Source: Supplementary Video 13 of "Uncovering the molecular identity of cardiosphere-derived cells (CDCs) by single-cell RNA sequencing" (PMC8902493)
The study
The authors compare CDCs, which are grown from human heart biopsies through a 3D sphere step with growth factors, with other heart cells. They also test what extracellular vesicles (EVs) released by CDCs or by cardiac fibroblasts (CFs) do to cultured heart cells.

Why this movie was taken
It is one of a set of CF scratch (wound healing) assays, used because CF migration is relevant to scar building after heart injury. A cell-free gap is scratched in a CF layer and then filmed. Across the set, cells get growth medium (positive control), serum-free medium (negative control), or serum-free medium with infant or adult CDC-EVs or CF-EVs. Which condition this file shows is not stated, nor is it certain whether the CFs are mouse or human. Single panel, grey transmitted-light image, no fluorescent marker described. The printed clock runs from day 0, 0:00 to day 2, 0:00 (48 h). A scale bar is present but hard to read.

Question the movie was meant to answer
How do the fibroblasts and the scratched gap behave over two days in this condition?

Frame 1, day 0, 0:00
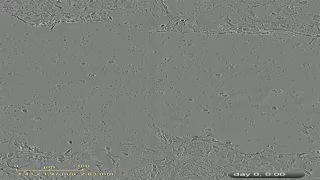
Cardiac fibroblasts, the cells that build and maintain the heart's collagen matrix, have just lost part of their layer to a scratch, and two banks of survivors face each other across bare substrate. In a crowded layer, contact with neighbours restrains each cell. A free edge lifts that restraint, and fibroblasts typically respond by polarising: Rac-driven actin pushes out a lamellipodium, integrins grip the matrix, and myosin II pulls the rear forward. They tend to move as loosely connected individuals rather than as an epithelial sheet. Serum or growth factors such as PDGF strengthen this response and also drive division, so closure can reflect both. The assay asks how far the medium or EVs used here, an unstated condition, support that movement, as a proxy for scar-forming behaviour.

At time zero the cells have not yet responded. Both banks are densely textured with elongated cells, and one margin is a compact, nearly straight ridge, probably cells peeled back or contracted by the scrape, while the opposite margin is more ragged. No spread fibroblasts are evident well inside the gap; the small scattered specks there are probably fragments of torn cells or loosely attached rounded cells, and they give a baseline for judging later invasion.

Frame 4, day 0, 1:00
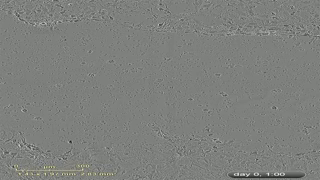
The fibroblasts at the wound edge are rearranging in place, with little net advance in this first hour. That fits the time a cell needs to rebuild adhesions and polarise its actin before it can crawl, and fibroblasts commonly cover only tens of micrometres per hour. Parts of the straight ridge on one bank have broken up into separate cell outlines. On the ragged opposite bank, the sharp border has become a diffuse fringe, with a few cell outlines lying slightly into the gap.

Cells pulled up by the scrape are probably reattaching and flattening, which lowers their contrast, while some extend their first protrusions. The softer, finer texture throughout the image also reflects a change in image quality, so I would not measure advance from it.

The larger bodies inside the gap keep their positions, so they are stuck to the substrate rather than floating, and none has visibly spread into an elongated fibroblast.

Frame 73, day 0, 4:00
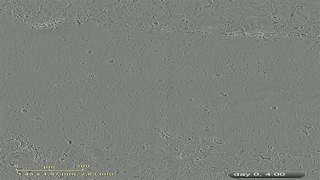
The fibroblasts are still mainly respreading and reorganising at the wound edge rather than invading. After three more hours both banks face each other across almost the same gap. Along the straighter margin, dark, compact cell bodies have thinned out and the ridge is broken into finer, fainter outlines, with at most short projections past the old border. On the ragged bank, some crowded clumps have loosened and longer, thin cell outlines show up within the fringe, without a clear shift of the front.

This supports the earlier idea that scraped-up cells are flattening back onto the substrate: new integrin adhesions and actin-driven spreading would thin the cells and lower their contrast. Some loosely held cells may instead have detached, which the image cannot exclude. The slow start does not yet reveal the condition, because weak stimulation and ordinary recovery from scraping would look alike here.

The larger bodies inside the gap remain fixed and unspread, so they are probably debris or damaged cells, not pioneers.

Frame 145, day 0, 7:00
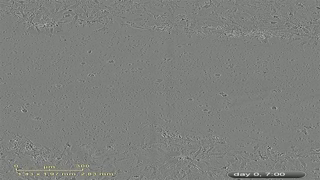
The fibroblasts are starting to shift from respreading to moving outward, though the bare band is still about 1 mm wide. Along the straighter margin, the thin ridge has loosened into a broader band, and over these hours short, separate projections have appeared on its gap side. They reach up to roughly 60 µm and are uneven along the edge. That is what I would expect once new adhesions let actin-driven protrusions hold and myosin begins to draw cell bodies after them. Some of this is probably still contracted cells flattening outward, so it is not yet proof of sustained migration.

On the ragged bank, the clumps have opened into finer outlines and elongated cells fan out within the fringe, but the front has barely moved. A dark, rounded body lying just ahead of this bank was drawn about 30 µm back along a thin strand behind it and sprouted a short tip toward the gap by hour 5. It is therefore an attached cell regaining contractile links and a front, not one that is floating off.

The bodies inside the gap remain fixed and unspread, which strengthens the debris reading: any closure will have to come from the banks.

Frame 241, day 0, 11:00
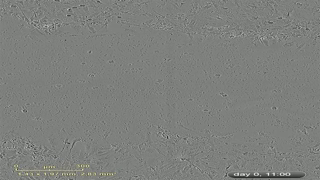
The fibroblasts at both margins are now polarising and sending out individual leaders, so this is the first convincing sign of migration rather than just flattening. On the ragged bank, the rounded cell that had regained a tip stretched into a spindle between hours 8 and 10, then drew back into a compact body by hour 11. A tall, curved neighbour now stands beside it, also reaching into the gap. Farther along, a thin outline appeared ahead of a clump around hour 9 and has stayed, which suggests that its protrusion is held by adhesions rather than retracting. Along the straighter margin, short spikes have lengthened in places, and a few faint, slender outlines lie just beyond the border, running along it rather than across.

The advance is patchy and still only about a cell length, with most of the gap open. That fits loosely connected cells, each probably settling its own Rac-driven front, rather than a sheet pulled forward together. More dark, compact bodies stand out inside the straighter bank; they could be cells rounding to divide or contracting, but no division can be followed. The fixed bodies in the gap remain unspread.

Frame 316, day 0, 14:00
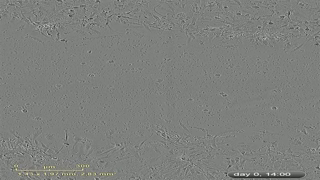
The fibroblasts are turning their first protrusions into committed, elongated leaders, but only a few at each edge, so migration remains sparse. At the straighter margin, a cell that was a short, faint streak at hour 11 has lengthened steadily into a long spindle slanting into the gap. That is what a stable front looks like when new adhesions hold while the rear stays anchored. Elsewhere on this margin a dark, compact body emerged on the gap side by hour 12 and has shifted a few tens of micrometres along the border, either a contracted leader or a rounded cell. A nearby comb of short projections became less distinct, so not every protrusion persists.

On the ragged bank, the compact cell at the border sent out one straight process from hour 12, now about 130 µm long and aimed into the gap, while its body stayed in place and a thin strand still ties it to the bank. Its curved neighbour flattened into a low patch instead. Slender processes have also lengthened beyond a clump. The printed field size and scale bar show that the picture is squeezed about 2.4-fold across the gap, so leaders are steeper and reach farther inward than they look. Most of the gap is still bare.

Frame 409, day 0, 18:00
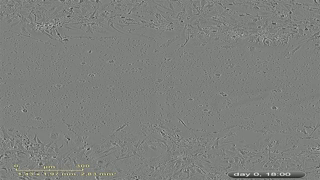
A few fibroblasts are now moving their bodies as well as extending protrusions, so sparse single-cell migration is under way by hour 18. At the straighter margin, the slanting spindle has shifted slightly farther into the gap while keeping its direction, consistent with a stable front and a rear that is starting to release. Nearer the middle of this bank, a short projection has lengthened over several hours into a second slanting leader. The compact body on the gap side is still rounded and has drifted back and forth along the edge, now touching neighbouring processes. It has stayed round for about six hours, much longer than mitotic rounding usually lasts, which favours a contracted or damaged cell over a dividing one.

On the ragged bank, a faint outline sharpened into a spindle after hour 16 and now lies ahead of its neighbours, and another stands out more clearly. The compact cell kept its straight process until hour 17; by hour 18 the process was gone, a thin bent streak lay ahead, and the cell body had moved about 50 µm toward the gap. Myosin probably pulled the body along the anchored process before that process released. With few leaders and most of the gap bare, invasion is still sparse.

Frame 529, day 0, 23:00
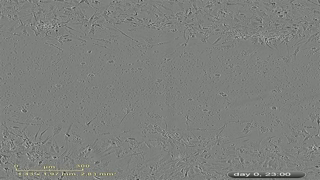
The fibroblasts are recruiting more leaders, and one now shows sustained crawling while its neighbours contract or turn, so the fronts advance unevenly. On the ragged bank, the foremost spindle swung toward the gap by hour 20 and moved its body about 200 µm inward in five hours, roughly 40 µm per hour. By hour 23 its front had fanned out and a thin tail trailed behind. That is real translocation, probably driven by myosin contraction and slow release of rear adhesions. Its neighbour held its direction until about hour 20, shortened, and now has several small processes, as if its polarity is being reset. Farther along, paired spindles have lengthened toward the gap. The compact cell stayed compact, edged forward and regrew a long gap-facing process, so losing its earlier process was a reversible pause.

At the straighter margin, one cell stretched into a long slanting spindle, while the second leader gathered into a small compact body at its tip. The right-hand leader turned to point more directly inward. The rounded body on this edge broke into several dark pieces around hour 23 while thin, flat processes appeared beneath it, either a cell respreading and leaving blebs or one that has died. Most of the gap remains bare.

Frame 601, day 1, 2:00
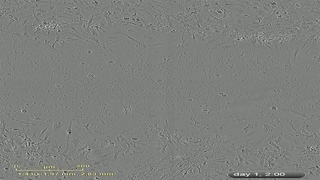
The fibroblasts are now running different phases of the crawl cycle side by side, gaining ground at some points and stalling at others. On the ragged bank, the compact cell kept its gap-facing process, flattened and sent out side branches by hour 25, then gathered its body slightly forward along that process, leaving a long thin tail. The anchored front probably gave myosin something to pull against while the rear adhesions still held.

The foremost cell lost its trailing tail and became star-shaped with little further advance. Rear release apparently left it without a dominant front, so this leader paused. A nearby cell kept its forward process but forked at the rear.

At the straighter margin, a slender leader reached into the gap and another lengthened farther along, while the long slanting spindle shortened. Most of the gap remains open, so weakly persistent single-cell migration still fits best.

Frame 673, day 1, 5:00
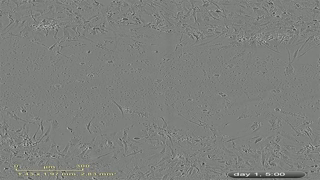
The paused leader has repolarised, showing that losing a dominant front is reversible. On the ragged bank, the foremost star-shaped cell favoured one arm by hour 27, and by hour 28 a smooth spindle aimed into the gap; then it held. Probably one Rac-driven front outcompeted the others. A low granular patch stays against its rear, so either part of the cell lags or a second cell lies there. The compact cell nearby surged about 60 µm inward by hour 27, then lost its gap-facing process and its long tail and slipped back by roughly half that distance. The cell with the forked rear became a single curved spindle.

At the straighter margin, one leader extended to about 300 µm from the edge by hour 28 and spread a broad tip, probably a lamellipodium. A group of fanned processes resolved into two diverging spindles, while the long slanting leader broke up by hour 29, retracting or flattening.

One gap body that had not moved for 27 hours shifted about 20 µm at hours 28-29, toward a flat cell that had spread out from the ragged bank and reached it. Small objects bound to a fibroblast's front are carried rearward with the actin flow [PMC5299216], so the cell has probably gripped a piece of debris. The gap remains largely open.

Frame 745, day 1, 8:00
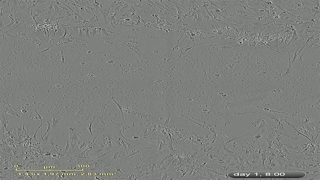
A fibroblast now appears to be carrying the gap body it reached from the ragged bank. The body stayed compact and moved steadily ahead of the cell's long trailing streak, about 50 µm along the gap by hour 32. Contractile body movement with slow rear release would move cell and debris together, but this path does little for closure. Other gap bodies, with no cell touching them, remain fixed.

At the straighter margin, one of the two diverging spindles left the bank: by hour 30 it lay free in the gap, then turned more directly inward and paused. It gained nearly 100 µm, the first clear detachment from this side. The broad-tipped leader advanced while its tip narrowed and bent sideways, probably as one side of its lamellipodium lost adhesion or actin support. A row of short projections also sharpened along this edge.

On the ragged bank, many edge cells lengthened toward the gap, and this front advanced visibly. Ahead of it a thin, flat cell, easy to miss, began crossing open substrate, while the foremost spindle largely held position. Cells steer individually, and more than half of the original millimetre is still bare.

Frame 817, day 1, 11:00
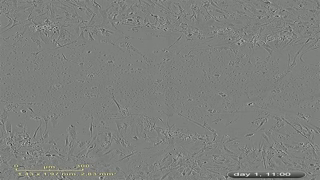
The fibroblasts near the ragged bank are loosening from their neighbours and moving as single cells. One slim edge cell crept into the gap, parted from the processes behind it and shortened, as if its rear adhesions let go and myosin recoiled the tail. The thin, flat cell that had begun crossing open substrate stood out as a spindle with a trailing tail at hours 33-34. It then flattened until it nearly vanished, but about 100 µm farther in, so it lost contrast without losing ground. The carried body moved obliquely inward, almost 100 µm in two hours, then stopped with only a thin trace of its carrier visible. The foremost spindle kept its front while its rear drew in.

At the straighter margin, the broad-tipped leader's front thinned to a faint granular patch but crept onward, still linked by a narrow strand to a shaft behind it. A thin lamella with little tension would look like this. A central leader was lost from view, while a new forked projection emerged nearby. Gains at some fronts still accompany losses at others, and the two banks remain far apart.

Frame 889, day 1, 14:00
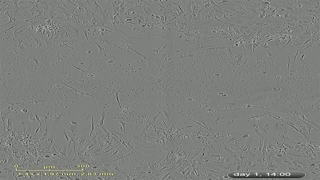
Some fibroblasts now work as independent cells well inside the gap, so invasion no longer depends only on leaders reaching out from the banks. The flat cell that crossed from the ragged bank regained contrast as a short streak at hour 36 and became a long bipolar spindle by hour 38. Its path in, at about 40 µm per hour, shows that these cells crawl as thin sheets as well as spindles. In front of the straighter margin, the detached cell stretched into a line about 200 µm long at hour 37, then shortened into a compact spindle farther in, as expected when myosin draws in a released tail.

The carried body stayed compact and almost still while thin processes reappeared on both sides of it, so its carrier has probably respread. Another long-fixed body shifted about 20 µm at hour 38, just as a faint arched process reached it, a second sign that cells grip loose debris.

The foremost spindle moved its front about 70 µm inward. The once broad-tipped leader came apart: its granular front stayed far inside while the strand behind faded and the shaft shortened. Its curved neighbour became compact, and a central slanting leader faded. The bare band has narrowed to roughly half its starting width.

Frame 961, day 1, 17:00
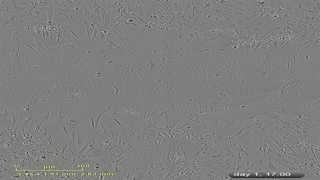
The fibroblasts inside the gap keep cycling between stretched, contracted and flattened states, and several now drag debris with them. The long bipolar spindle near the ragged bank lost its outline by hour 39 and became a low, granular patch, probably as its contractile tension fell and it respread. By hour 40 a thin process linked it to a second flat cell, whose own body lies between it and a long-fixed body. That body was drawn about 30 µm toward the flat cell. The foremost spindle parted from the granular patch behind it and split its leading end into a fork by hour 41, as if two fronts now compete.

The compact spindle that had detached from the straighter margin met another fixed body at hour 39, and the two then moved together along the gap. At this margin a long slanting leader held until hour 40; its shaft then shortened and a small curved cell lay where its tip had been, with no link visible, probably one of two cells in tandem that has let go. New spindles reach out farther along this edge, and an arched cell inside the gap holds a gripped body at its end. The body carried earlier shifted slightly, then paused. About half of the original gap remains bare.

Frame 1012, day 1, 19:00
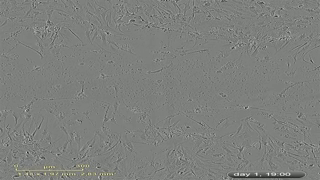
The fibroblasts inside the gap are turning tension into direction again, but their new fronts point different ways. Near the ragged bank, the granular patch gathered into a compact body by hour 42, then grew a distinct process toward the middle of the gap by hour 43, while its long lateral process stayed thin. Probably myosin raised its tension and one new Rac-driven front now leads, so the flat stage was a pause rather than loss. A process also rose beside the long-fixed body near the other end of the link; the round body itself did not change, so it is probably stuck to a cell rather than being one.

In front of the straighter margin, the curved cell became a spindle lying obliquely, about 45 degrees to the edge, and moved some 75 µm farther in. Another long-fixed body was pulled about 30 µm back toward this margin at hour 42, when a flat cell reached it, as a cell's rearward actin flow would do. The forked leader narrowed to a faint line, and the arched cell straightened with its gripped body still at its end.

On the ragged bank, an edge cell lengthened inward and two tall leaders were replaced by slimmer outlines slightly farther in. A bare central band remains.

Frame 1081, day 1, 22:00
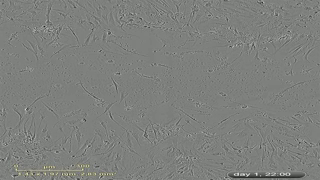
The fibroblasts are resolving competing protrusions into single axes, but more axes do not yet mean much inward travel. Near the ragged bank, the compact gap cell kept its inward process, lost its long lateral link by hour 45 and stretched into one slanting spindle. Its inner tip barely advanced while its broad, granular end moved obliquely back toward the bank, so elongation here added length rather than net progress. Its former partner also turned a process inward, perhaps contact repulsion or simple retraction. The foremost spindle, which had thinned to a line, thickened again by hour 46 with its front near the middle of the gap. Nearby, two tall leaders crossed and separated, and a slender cell ahead of the bank condensed into a distinct spindle.

Midway across, the body picked up from the straighter side travelled a further 65 µm or so along the gap, compact throughout, with faint processes of its carrier beside it. In front of the straighter margin, another small body, fixed for more than 40 hours, was displaced about 40 µm by hour 44 as thin processes spread around it. A rounded shape appearing there is therefore moved debris, not a cell in mitosis. Other leaders on this side lengthened obliquely. Local crowding has increased, yet a bare central zone persists.

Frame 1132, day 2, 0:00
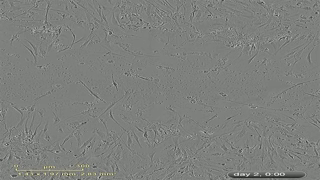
At 48 h the fibroblasts are still motile but have not closed the wound, because fronts continue to form and collapse in neighbouring cells. Near the ragged bank, the slanting gap spindle slimmed and lost its granular end while holding its place. A neighbour stretched into a long spindle reaching farther inward, and the foremost spindle still stands near the middle of the gap. The recently condensed spindle shortened by hour 47, then gave way to a faint, forked outline, probably tension release and respreading with competing fronts. One cell crawled away from the round body it had been attached to and left it behind, which separates cell from debris most clearly.

Midway across, the carried body kept moving along the gap until it lay against a neighbouring spindle. At the straighter margin, one leader bent into a hook while others sharpened toward the gap.

Over two days, the ragged bank has advanced as a loose fringe of gap-facing spindles, and scattered single cells have populated the space ahead without a joined front. Polarity and contractility clearly work, but direction is held only in bursts. Without a labelled control I cannot name the condition or separate migration from any division.

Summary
Cardiac fibroblasts bordering a scratch about 1 mm wide lose neighbour contact on one side, and here they responded as loosely connected individuals. From 0 to about 7 h they mostly respread and reorganised at the edges, probably rebuilding integrin adhesions, with little advance. By 11 h separate leaders polarised into the gap, and by 18-23 h the best one moved its body at about 40 µm per hour with a trailing tail. From then on, cells cycled between extension, contraction, flattening and turning. That is the behaviour expected when Rac-driven fronts compete and myosin pulls in rears as adhesions release, although no molecule was imaged. From about 30 h, cells that had left each bank crossed open substrate, some as spindles and some as thin, faint sheets. Several small bodies that had lain still in the gap began to move only when a cell reached them, so they are probably debris gripped and carried by fibroblasts. By 48 h, cells were scattered across much of the gap, more densely near the ragged bank. No joined front formed.

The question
The movie answers this partly. In this condition the fibroblasts survive, polarise and migrate, but populate the gap rather than close it in two days. The band free of cell texture narrows from about 1 mm at 7 h to roughly 0.85 mm at 24 h and 0.55 mm at about 40 h; later, scattered cells make a single width meaningless. The picture is squeezed about 2.4-fold across the gap, so inward progress looks smaller than it is, and faint flat cells make these figures approximate. Five other unlabelled recordings of the set also lack a continuous layer across the gap at 48 h, so incomplete closure does not by itself point to weak stimulation. The condition is unstated, so the movie cannot say whether EVs, serum or its absence produced this, nor separate migration from division.

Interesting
First, the banks look unequal: the ragged front advanced about 300 µm by 40 h and the straighter one about half as far. Local density, scrape damage or residual matrix could favour one side. I am moderately confident, from a single field. Tracking cells from both edges in replicate wounds, with matrix staining, would test it.

Second, fibroblasts seem to collect debris. At least four bodies, still for 27 to 41 h, moved when a cell arrived, and several first shifted toward that cell, as objects bound to a fibroblast's front do when actin flow carries them rearward [PMC5299216]. Cardiac myofibroblasts are reported to engulf dead cells after infarction [PMC7373612], but uptake is not shown here. The contact is fairly clear, the identity of the bodies is not. A viability dye and a pH-sensitive label on debris would test it.

Third, the foremost cell, if it is one cell throughout, gained about 500 µm in 30 h, near 16 µm per hour against 40 in its best burst. So lasting direction, more than motility, may limit closure. Labelled nuclei with an actin reporter would measure persistence, and a PDGF gradient or Rac and myosin inhibitors could test its control.

